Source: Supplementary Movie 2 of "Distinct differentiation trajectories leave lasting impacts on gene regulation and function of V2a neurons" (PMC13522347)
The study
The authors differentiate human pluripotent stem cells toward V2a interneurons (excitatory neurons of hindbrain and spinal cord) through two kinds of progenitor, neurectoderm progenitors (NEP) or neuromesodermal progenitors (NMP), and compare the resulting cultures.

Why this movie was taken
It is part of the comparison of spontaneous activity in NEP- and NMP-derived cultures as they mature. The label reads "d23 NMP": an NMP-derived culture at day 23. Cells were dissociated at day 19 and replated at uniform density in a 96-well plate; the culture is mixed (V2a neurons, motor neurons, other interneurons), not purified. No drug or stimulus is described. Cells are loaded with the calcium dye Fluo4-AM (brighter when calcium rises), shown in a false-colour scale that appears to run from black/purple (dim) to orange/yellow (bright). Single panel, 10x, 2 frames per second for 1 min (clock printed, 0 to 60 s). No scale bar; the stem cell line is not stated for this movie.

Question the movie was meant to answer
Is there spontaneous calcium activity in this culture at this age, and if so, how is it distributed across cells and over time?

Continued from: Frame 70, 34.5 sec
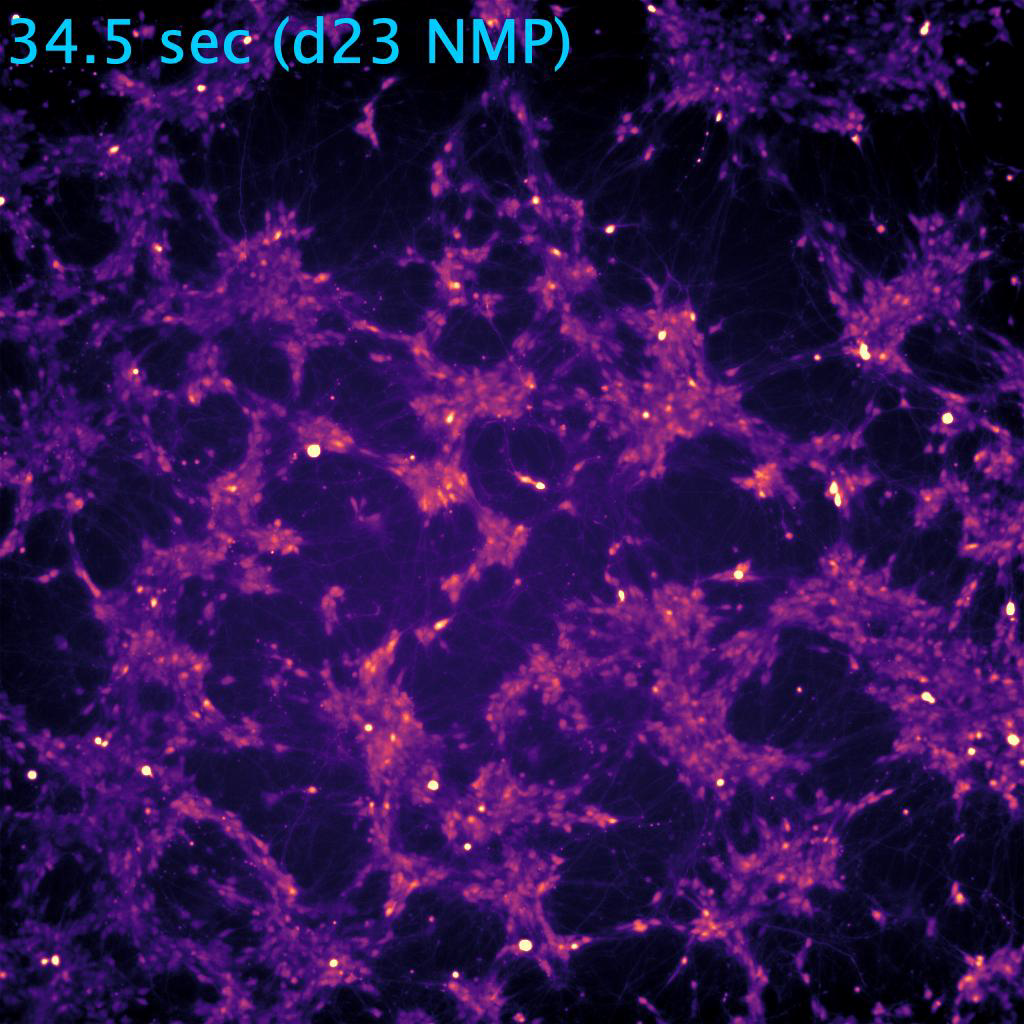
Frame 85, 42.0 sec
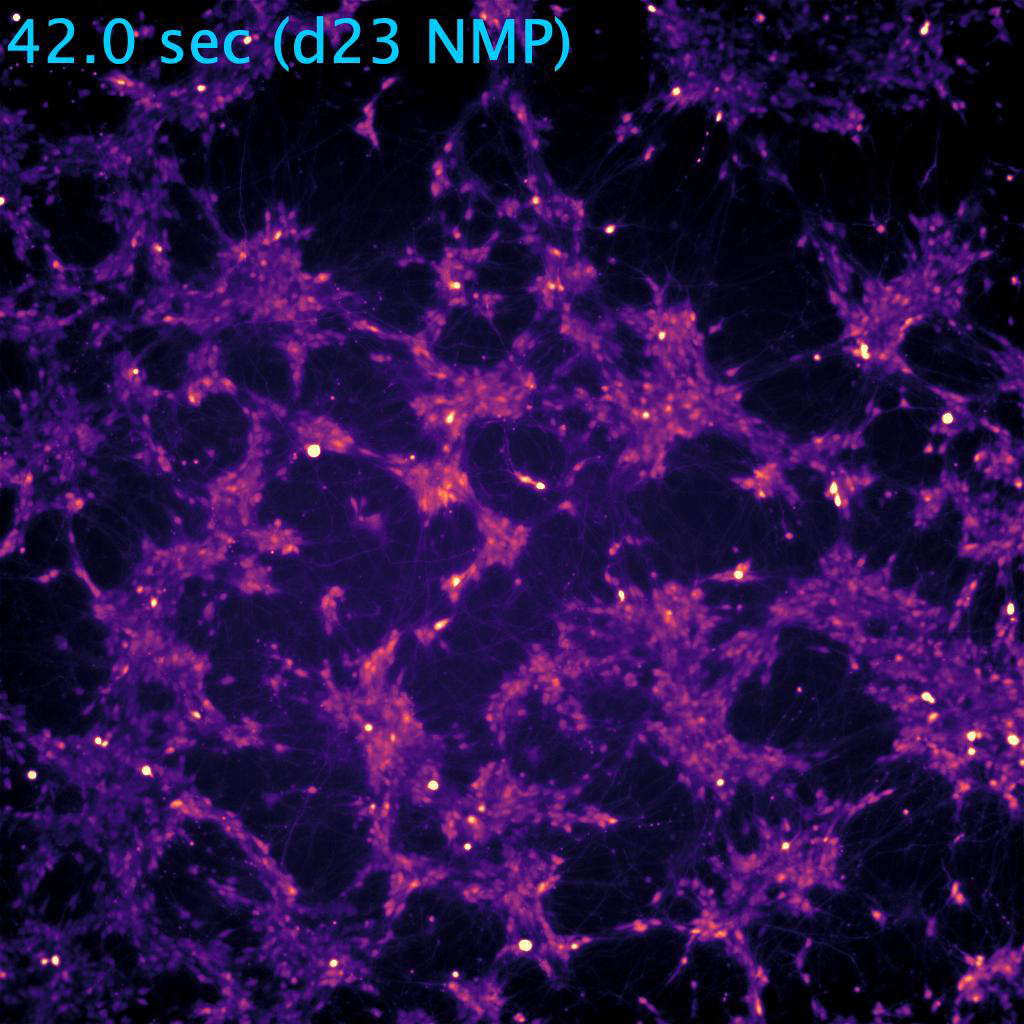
Most clusters fire twice more in this interval, near 38.5 and 42 sec, and the strong responders fire around those events. At 41.5 sec the central, ring-shaped, lower-central and right-margin clusters rise within one frame, and the upper-left cluster follows at 42.0 sec. The upper-right and top-right clusters lag behind, and the lower-left cluster peaks between the two events, at 40.5 sec, so timing remains modular.

The brightest knot soma fires again at 38.5 to 39.0 sec, with the elongated cord neuron active at almost the same moment, as it was in every earlier burst of that soma. The cord neuron also fires without the knot, as near 8 and 30 sec, so a shared input that the knot follows only sometimes is more plausible than a one-way relay; few events keep this tentative.

The slender neuron beside the knot, dim from 38.5 to 40.0 sec, brightens from 40.5 sec and its fine curved neurite becomes visible, so calcium probably rises well beyond the soma. Its three main bursts start about 13 to 14 seconds apart, which a slow intrinsic rhythm could explain. A soma in the cord below the knot rises by 39.5 sec and stays high, perhaps through sustained firing.

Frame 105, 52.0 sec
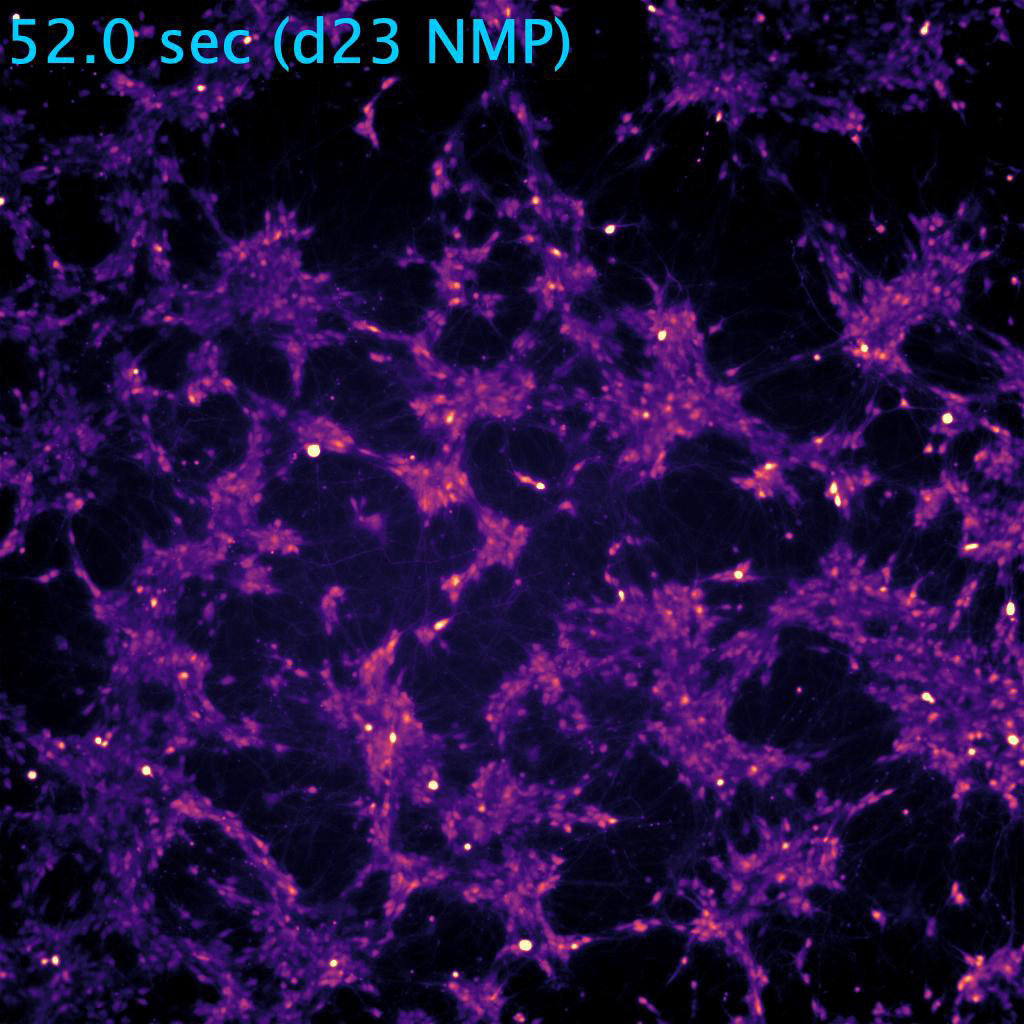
Coupled clusters keep firing in near-unison, at about 45.5 and 51.5 sec, with a partial event near 48.5 sec in the ring-shaped, lower-central and above-right clusters. Around 51 sec the upper-left clusters lead, the ring-shaped and central clusters follow by 51.5 sec and the top-right cluster comes last, so the leading region has changed again.

The two somata at the upper edge of the ring-shaped cluster fire together for a second time, at 47.5 to 48.5 sec, some 37 seconds after their first joint burst. Repeated pairing makes a common input or direct coupling more likely than coincidence. Close neighbours can still differ: in a left-hand cluster, two somata are bright at 48.5 sec, but one fades while the other persists. A soma in the long cluster below and left of the knot fires at 51.5 sec, as that cluster rises, and the right-hand bridge neuron has fired again by 51.0 sec.

The second elongated cord neuron, which fired at about 46 sec, fades over several seconds, giving a clear example of slow calcium clearance. The soma in the cord below the knot declines, so its prolonged burst was finite. The slender neuron's body stays bright as its curved neurite fades, perhaps because thin processes clear calcium faster.

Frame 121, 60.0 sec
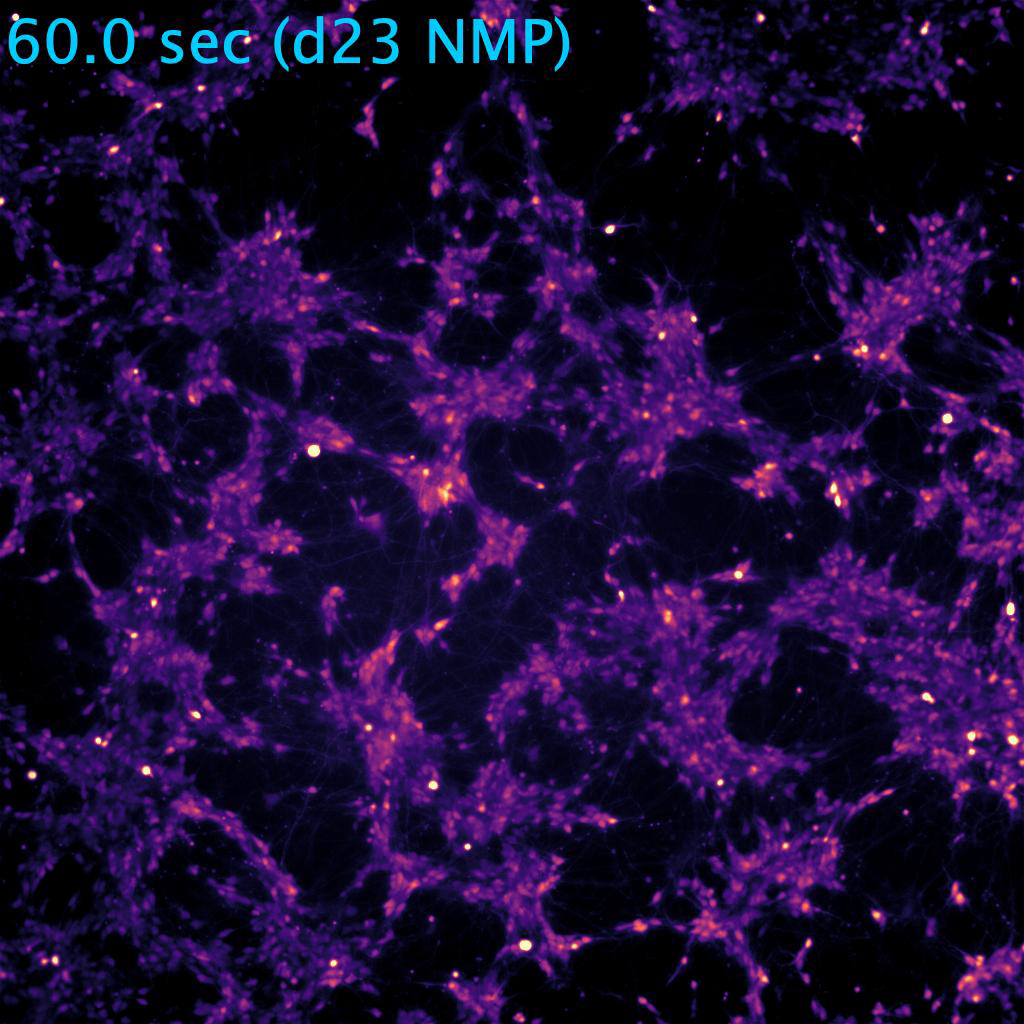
The minute ends with two more network events, near 54.5 and 58 sec, and with the brightest knot soma firing for the fifth time. The upper-left, lower-left and ring-shaped clusters peak at 57.5 to 58 sec, while the top-right cluster fired earlier, at 56.5 sec, and the right margin is slightly later. By 60.0 sec most of these clusters are falling again.

The knot soma climbs from 58.0 sec and stays high through 60.0 sec, although the cluster around it is dimming at 58 sec, so a strong burst does not require its whole neighbourhood to fire. Its bursts, near 2, 14, 21.5, 38.5 and 58 sec, are separated by 7 to 20 seconds, too irregular for a simple slow clock. The elongated cord neuron again fires within half a second of it. The slender neuron fades as the knot rises, so those two are not simply co-active. The soma in the long cluster below and left is fading slowly and is still above rest at 56.5 sec.

Over the minute, this culture combines a fast, weak, culture-wide rhythm with stronger, irregular bursts in a minority of neurons. Drug blockade would be needed to separate synaptic drive from intrinsic firing.

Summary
Spinal-type neurons in this mixed culture fire spontaneously while living in re-aggregated clusters joined by cords and fine neurites. Their activity has two layers. Most packed somata share a weak calcium rise, typically 5 to 10% of the displayed signal, that recurs about 14 times in the minute at intervals of 3 to 6.5 seconds. It does not reach all clusters at once: the first event appears at the right margin by 1.0 sec, in the upper left by 1.5 to 2.0 sec, in the centre at 2.5 sec and in the lower left at 3.5 sec. Later events start elsewhere, for instance above and right of centre at 20.5 sec, and from about 25 sec clusters sometimes skip a turn. On top of this, a minority of neurons make large transients that rise within a frame or two, probably through voltage-gated calcium channels during bursts, and lose half their signal in about four seconds. The bridge neuron fires six times, the brightest knot soma five times (near 2, 14, 21.5, 38.5 and 58 sec) and the slender neuron three times. Neurons and gaps dim together, probably mainly through bleaching or background fading.

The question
Spontaneous calcium activity is present, and it is both widespread and local. The weak rises are coordinated across the culture, with 24 to 36 of 36 regions taking part in each event but spread over one to three seconds. They are absent from neighbouring gaps and nearly absent from saturated dead bodies, so lamp or focus flicker is an unlikely cause. The large transients are sparse at any moment, differ between neighbours, and start more often during the culture-wide rises than chance would predict, though many start between them. In the paper's companion recordings, the d23 NEP culture shows only two abrupt events, 22 seconds apart, that fill the whole field within a frame, and the d43 NMP culture shows five strong, nearly simultaneous events about 14 seconds apart. This d23 NMP culture is therefore faster, weaker and more loosely coordinated than either, although each is one field and cell packing differs greatly. The movie cannot identify cell types or separate synaptic from intrinsic drive.

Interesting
First, the clusters may act as coupled modules. In other clustered neuronal cultures, groups of clusters ignite in sequence, and the sequence varies from burst to burst [PMC4154651]. At 10x the field is probably about a millimetre across, so crossing it in two to three seconds seems fast for a glial calcium wave, but slow for plain axonal conduction; build-up of excitation within each cluster would fit. Confidence in the staggered rhythm is high, in its mechanism moderate. Faster imaging and cutting the cords would test it.

Second, excitatory V2a cells may drive the rhythm. In mouse stem-cell-derived cultures, hindbrain V2a neurons generate synchronized bursts that recruit motor neurons through AMPA receptors [PMC6811747], and in rodent spinal cultures AMPA-receptor block removes network bursts but leaves asynchronous intrinsic firing [PMC7198714]. The two layers seen here resemble that split. This is a guess; AMPA-receptor block should remove the shared rises and spare some single-cell bursts, and labelled V2a neurons would show whether they lead.

Third, some cells fire in fixed company. The ring-cluster pair fires together at 10 and 48 sec, outside the 13 sec culture-wide event, and the elongated cord neuron is active within half a second of all five bursts of the brightest knot soma, while also firing without it. Confidence is low to moderate because the pairs were picked by eye; longer recordings with shuffled-time tests and gap-junction block would help.

